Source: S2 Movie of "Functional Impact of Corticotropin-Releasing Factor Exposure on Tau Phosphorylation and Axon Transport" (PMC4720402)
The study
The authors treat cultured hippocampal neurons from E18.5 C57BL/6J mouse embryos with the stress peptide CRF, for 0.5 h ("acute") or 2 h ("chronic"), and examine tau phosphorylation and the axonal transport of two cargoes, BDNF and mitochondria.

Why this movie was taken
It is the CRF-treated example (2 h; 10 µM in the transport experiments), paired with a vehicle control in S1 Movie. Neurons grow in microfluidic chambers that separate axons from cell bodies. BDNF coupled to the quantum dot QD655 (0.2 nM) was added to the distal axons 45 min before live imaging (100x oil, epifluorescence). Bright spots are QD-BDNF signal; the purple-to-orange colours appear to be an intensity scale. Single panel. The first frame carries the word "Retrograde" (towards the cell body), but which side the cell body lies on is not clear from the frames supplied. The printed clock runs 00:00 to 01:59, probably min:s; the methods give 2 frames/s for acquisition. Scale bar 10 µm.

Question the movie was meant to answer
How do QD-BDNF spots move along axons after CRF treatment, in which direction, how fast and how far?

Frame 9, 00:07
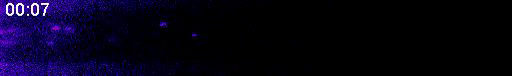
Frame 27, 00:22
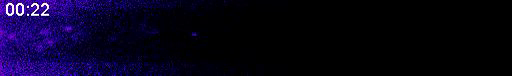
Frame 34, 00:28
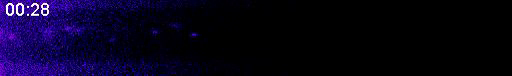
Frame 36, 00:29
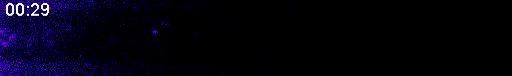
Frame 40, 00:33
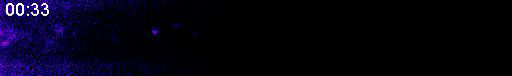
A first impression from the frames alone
One BDNF cargo moves fast in both directions for nearly two minutes with no net delivery. Seen: one punctum at a time occupies ordered positions over about 12 µm. Single steps are usually 0.5-1.5 µm per clock second and sometimes 2-3 µm, and legs reach up to about 6 µm (back 01:20-01:25, forward 01:27-01:33). Almost every gain is cancelled, while two neighbouring puncta hold position and rule out drift. Known: signalling endosomes usually move mainly one way, with pauses. Inference: a cargo with normal instantaneous speed but failing directionality suggests loss of motor coordination (dynein against kinesin) rather than motor slowing. CRF or tau change is one possible cause, but this field alone cannot show it.

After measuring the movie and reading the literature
Growth-factor dot wanders randomly along one axon
In the one stress-hormone-treated nerve fibre shown, one quantum-dot-tagged BDNF spot slides back and forth over about 12 micrometres for two minutes, with steps that look more like random diffusion along the fibre than motor-driven runs, and the same kind of motion has been described in untreated axons.

Three needed tests cannot be run here: no motor was inhibited, no marker separates membrane from endosome, and images come once per second. All claims concern one spot in one CRF movie.

The observation holds. After removing repeated frames, one mobile BDNF spot can be placed in 90 of 120 seconds. It keeps to a single curved line, ranges over about 12 µm and travels about 100 µm for under 4 µm net. Stationary neighbours move by no more than 0.05 µm. Shuffling its positions nearly triples the mean step, so it is a moving object, not a row of blinking dots.

The interpretation is not supported. The reader took step size per second as motor speed and reversals as failed coordination of dynein and kinesin. A motor-driven cargo should tend to continue in the same direction. Here successive steps are uncorrelated or slightly opposed (-0.21), and squared displacement grows almost in proportion to time (exponent 0.81); this holds in six subsets of the track. Motor runs averaging a second or more never reproduced it (0 of 300 simulations per setting). Two of two clear vehicle cargoes, measured the same way, are plainly directed.

Several measurements count against simple diffusion. Pure Brownian motion matches the step correlation in only about 1-3% of simulations, unless localisation or linking error of about 0.5 µm is added, so confinement or tracking error must contribute. Runs under half a second are not firmly excluded, although they need 2-5 µm/s. My earlier test of leg length has little power and is not used. One-dimensional, mildly confined diffusion remains the best reading at about 75%. That the BDNF sits on surface receptors is inference.

The detector that recovers this spot found nothing comparable in the vehicle movie (0 of 1), which is weak evidence because that field is lit differently and only partly covered. It cannot link the motion to CRF.

The source paper appears to show this movie as the kymograph in Fig 2B, where the spot is a scatter of uncommented streaks. It reports slower, less retrograde and more anterograde and stationary BDNF, but no diffusive class in the passages read. The motion is in print: PMC9008462 describes back-and-forth, diffusive-like, one-dimensional BDNF-QD motion, common where BDNF is added to untreated sensory axons, and places it before active transport. What is left is a wider range in one hippocampal axon.

A caution follows, as inference: dots like this, scored segment by segment, could enter both 'anterograde' and 'retrograde' counts without motor transport.

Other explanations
1. Dynein-kinesin tug-of-war with lost directionality (first reader). For: steps of about 1 µm/s resemble motor speed; no net gain; sub-second reversals not excluded. Against: runs averaging 1 s or more rejected (0 of 300 simulations per setting); shorter runs need 2-5 µm/s, above the 1.0-1.5 µm/s reported for BDNF-QD. About 15%.
2. A CRF or tau effect on this motion. For: 2-h CRF axon; 0 similar tracks in S1. Against: 1 spot, 1 field, 1 vehicle movie; the class is prevalent in untreated distal axons; axonal position and soma side unknown. About 10%; not testable here.
3. Fixed blinking dots. Rejected by shuffle and continuous positions. <3%.
4. Drift, focus, repeated frames. Stationary dots hold to 0.05 µm; repeats removed. <2%.
5. Two or more QDs swapping identity. A brief second mobile spot is seen at x about 88-97 px in unique images 91-99; 28 images have no spot. About 10% for part of the record.
6. Free QD in medium. Expected diffusion is tens of µm²/s (established knowledge) and not along a curved line. <2%.

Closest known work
Nearest: PMC9008462 (opened). BDNF-QD655 in compartmented DRG axons: a 'back-and-forth', 'diffusive-like', one-dimensional class, confined to 3-7 µm, prevalent for 2 h in the axonal compartment where BDNF was added, 4/400 in microchannels, read as not yet in active transport. Same: probe, chamber type, motion. Differs: DRG, no CRF, 3-7 rather than about 12 µm. It says hippocampal and cortical axons show similar behaviour, citing Cui 2007 (PMC1959439; tried, not in the open collection). Left as new: only a wider range in one hippocampal axon under CRF.
PMC8708879 (opened): single TrkA and p75NTR diffuse on human neurites; no BDNF or CRF.
PMC4735336 (opened): NGF vesicles move both ways in DRG axons, about 10% anterograde; vesicle transport.
PMC5290618 (opened): BDNF-GFP endosomes about 90% retrograde directedness; fluttering and reversal mentioned.
PMC4987283 (opened): QD-labelled GABAB receptors diffuse laterally in axon membrane.
PMC10662051 (abstract opening only): vesicles with dynein and kinesin-3 reverse without regulators.

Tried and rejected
Bulk linking of all dim S1 spots gave mostly false tracks; replaced by seeded tracking and the S2 detector in six S1 corridors. Fixed blinking dots, drift and repeats rejected. Motor runs of 1 s or more rejected; shorter ones only weakened. The leg-length test proved underpowered and is no longer used as support. Low net/total does not mark CRF: the S1 bright particle, once nearly stopped, wobbles with exponent 1.0 and net/total 0.03, though with steps of only about 0.2 µm SD. A search for CRF with transport reversals found only the source paper as relevant.

